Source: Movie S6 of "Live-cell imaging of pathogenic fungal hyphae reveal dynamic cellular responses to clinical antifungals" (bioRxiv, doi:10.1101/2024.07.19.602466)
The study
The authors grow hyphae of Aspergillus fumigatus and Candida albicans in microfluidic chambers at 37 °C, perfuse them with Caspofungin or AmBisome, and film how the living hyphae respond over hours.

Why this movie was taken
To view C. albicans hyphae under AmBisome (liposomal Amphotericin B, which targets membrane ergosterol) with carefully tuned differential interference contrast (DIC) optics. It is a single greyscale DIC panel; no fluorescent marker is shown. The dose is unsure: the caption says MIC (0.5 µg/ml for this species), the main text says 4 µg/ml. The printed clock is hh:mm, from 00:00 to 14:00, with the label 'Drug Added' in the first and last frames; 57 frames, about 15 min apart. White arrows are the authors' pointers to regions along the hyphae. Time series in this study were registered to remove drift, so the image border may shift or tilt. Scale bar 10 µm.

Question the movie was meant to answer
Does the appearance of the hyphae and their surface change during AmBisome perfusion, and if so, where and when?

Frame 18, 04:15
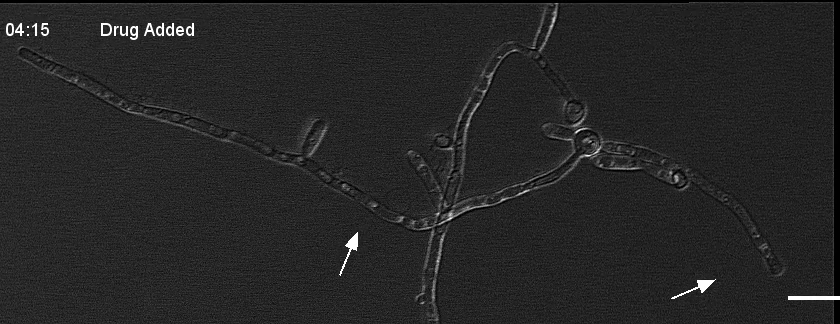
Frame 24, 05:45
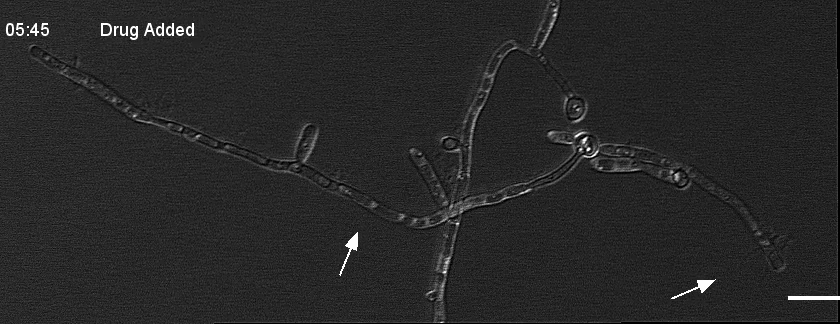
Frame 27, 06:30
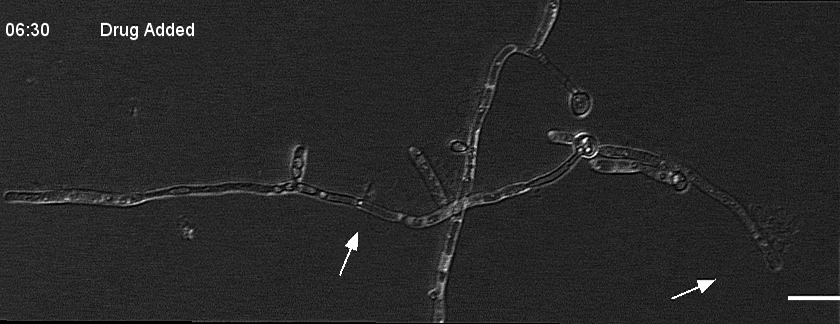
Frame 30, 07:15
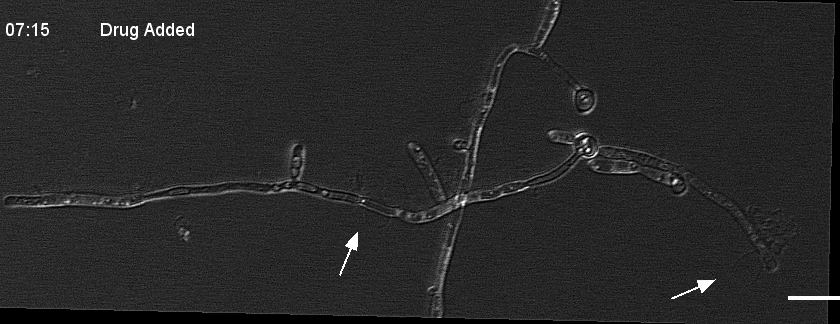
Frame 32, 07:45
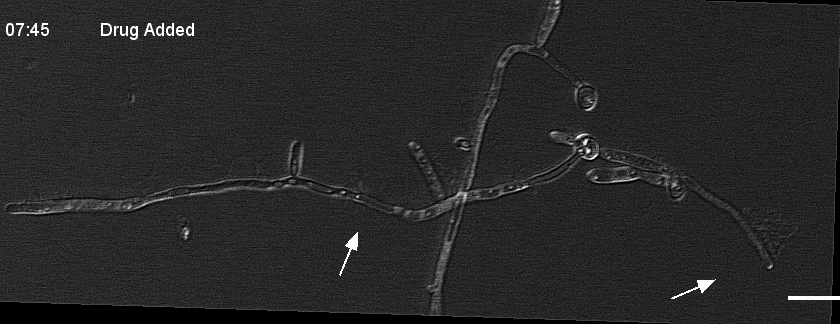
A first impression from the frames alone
The long hypha settles into a bend at the same segment that grows the surface spike. Seen: a spike with fanning threads rises at 06:00 and a bright spot lies in the tube at its root by 06:30. The outer hypha first bends beyond the stout branch at 06:15, and by 06:30 the bend has moved back to this segment, carrying the branch. The tube does not break. Inference: one local defect, such as a weakened wall or a septal collar of a turgorless compartment, could both release material and act as the mechanical weak point. The segment may instead simply lie next to the last adherent stretch near the crossing.

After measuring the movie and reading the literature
Drug-treated hypha kinks where it shed material
In one Candida hypha filmed for 14 hours in AmBisome, the outer part swings sideways in two steps after six hours and keeps a kink near a spot where a thread-bearing spike had just appeared, but a loosened filament bending near its anchored end would explain this just as well.

What cannot be shown comes first. The claim that one defect both released material and acted as a hinge needs many hyphae with resolved strands, marked septa and a known load. None is available; the pairing is one kink at one spike in one hypha.

The event itself is there. The spike is absent at 05:45 and present at 06:00. By 06:15 only the outer hypha has moved: the tip portion turns 17.5 degrees, the spike-to-branch stretch about 3. By 06:30 all parts beyond the spike turn together by 13-15 degrees, carrying the stout branch, while the stretch near the crossing stays still. Registration tilt is 1.3 degrees. A two-wall fit gives a kink of 1.9 degrees (sd 4.9) before and 10.3 degrees (sd 2.3) after; 13 of 14 later frames exceed every earlier one. The bright body in the tube appears with the bend, not with the spike, as a neighbouring bright vacuole vanishes.

Several measurements weaken the match of place. The fitted hinge lies within about one hyphal width of the spike in 11 of 14 frames, but ranges over 24 pixels, and 5 of 10 earlier frames already had their weak bend in that window. Part of the second turn, 7 degrees, lies nearer the anchor. Further bends lie beyond the branch. The strand-bend correlation was positive overall but weak for each step.

A loosened filament pushed sideways and bending near its fixed end is the simpler reading. A clump moves the same way in the same intervals, and the hypha had shifted direction at this stretch, with an irregular bend nearby, before any spike. In Movie 2 one other AmBisome-treated C. albicans hypha swings about 12 degrees with no visible strand at its pivot. Against it, a simple beam would bend most at the anchor, and A. fumigatus hyphae under AmBisome in Movie 1 showed no comparable swing by eye. Flow as the force is inferred from the Methods. A septum is disfavoured, since those visible early lie elsewhere.

The preprint text, captions and Figures 2 and 3 report protrusions and growth, not the swing; neither do the passages read of the published version. Bending hyphae by flow is an established measurement. What remains new is a single coincidence of kink and extrusion site, worth a controlled test but not evidence of cause.

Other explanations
1. A local wall or membrane defect let the spike out and acted as the hinge. About 18%. For: spike precedes kink by 15-30 min; kink near it in 11 of 14 frames; a refractile body appears at the kink; strand signal and total bend correlate (rho 0.31, no circular shift as high). Against: one hypha; hinge spread of 24 px; a weak bend already in that window in 5 of 10 pre-event frames; strands can bias the trace; the separate steps give p 0.15 and 0.06. In Movie 2 no strand is visible at the pivot, though resolution is low.
2. A septum of a turgorless compartment is the hinge. About 8%. For: sharp DIC contrast step at the spot in f27-30. Against: septa visible early lie near x=390-395 and x=272-280; a later septum cannot be excluded.
3. Registration, focus or splicing. Under 5%: tilt 1.3 deg against turns of 15-32 deg. Focus may exaggerate the contrast step.
4. Release of the clump near x=190 set off the first bend. Low, about 4%: bulge in f22-24, clump in f25, but the first bend is spread over about 145-280 px.

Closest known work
Nearest opened: PMC12884456, the published version of this study: same movie and protrusions, no bending in the passages read. PMC11563782 (opened in part): bending tests of A. niger hyphae by flow in a microfluidic chip, comparing with published C. albicans stiffness and noting floor adhesion; same physics, no antifungal and no local kink. Left as new: one kink near one AmBisome extrusion site. Abstracts only: PMC3235109, C. albicans perforated, deformed and shrunken by amphotericin B or flucytosine, softer with flucytosine; PMC6707306, adhesion and dispersion of C. albicans under flow.

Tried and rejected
Column-wise and automatic tip tracing failed in many frames. Tangent maps were noisy near vacuoles. The first template fit placed the hinge loosely; the larger repeat confirmed the kink size but not an exact place, and one pre-event frame gave an outlying -10 deg. The strand-bend correlation is not relied on. Movie 2's parent-segment control varied by 37-50 deg, so its pivot is not located, and its fluorescent area shrank during the swing. Tests that the causal claim needs and that could not be run here: wall stiffness, marked septa, flow direction, many hyphae with resolved strands.

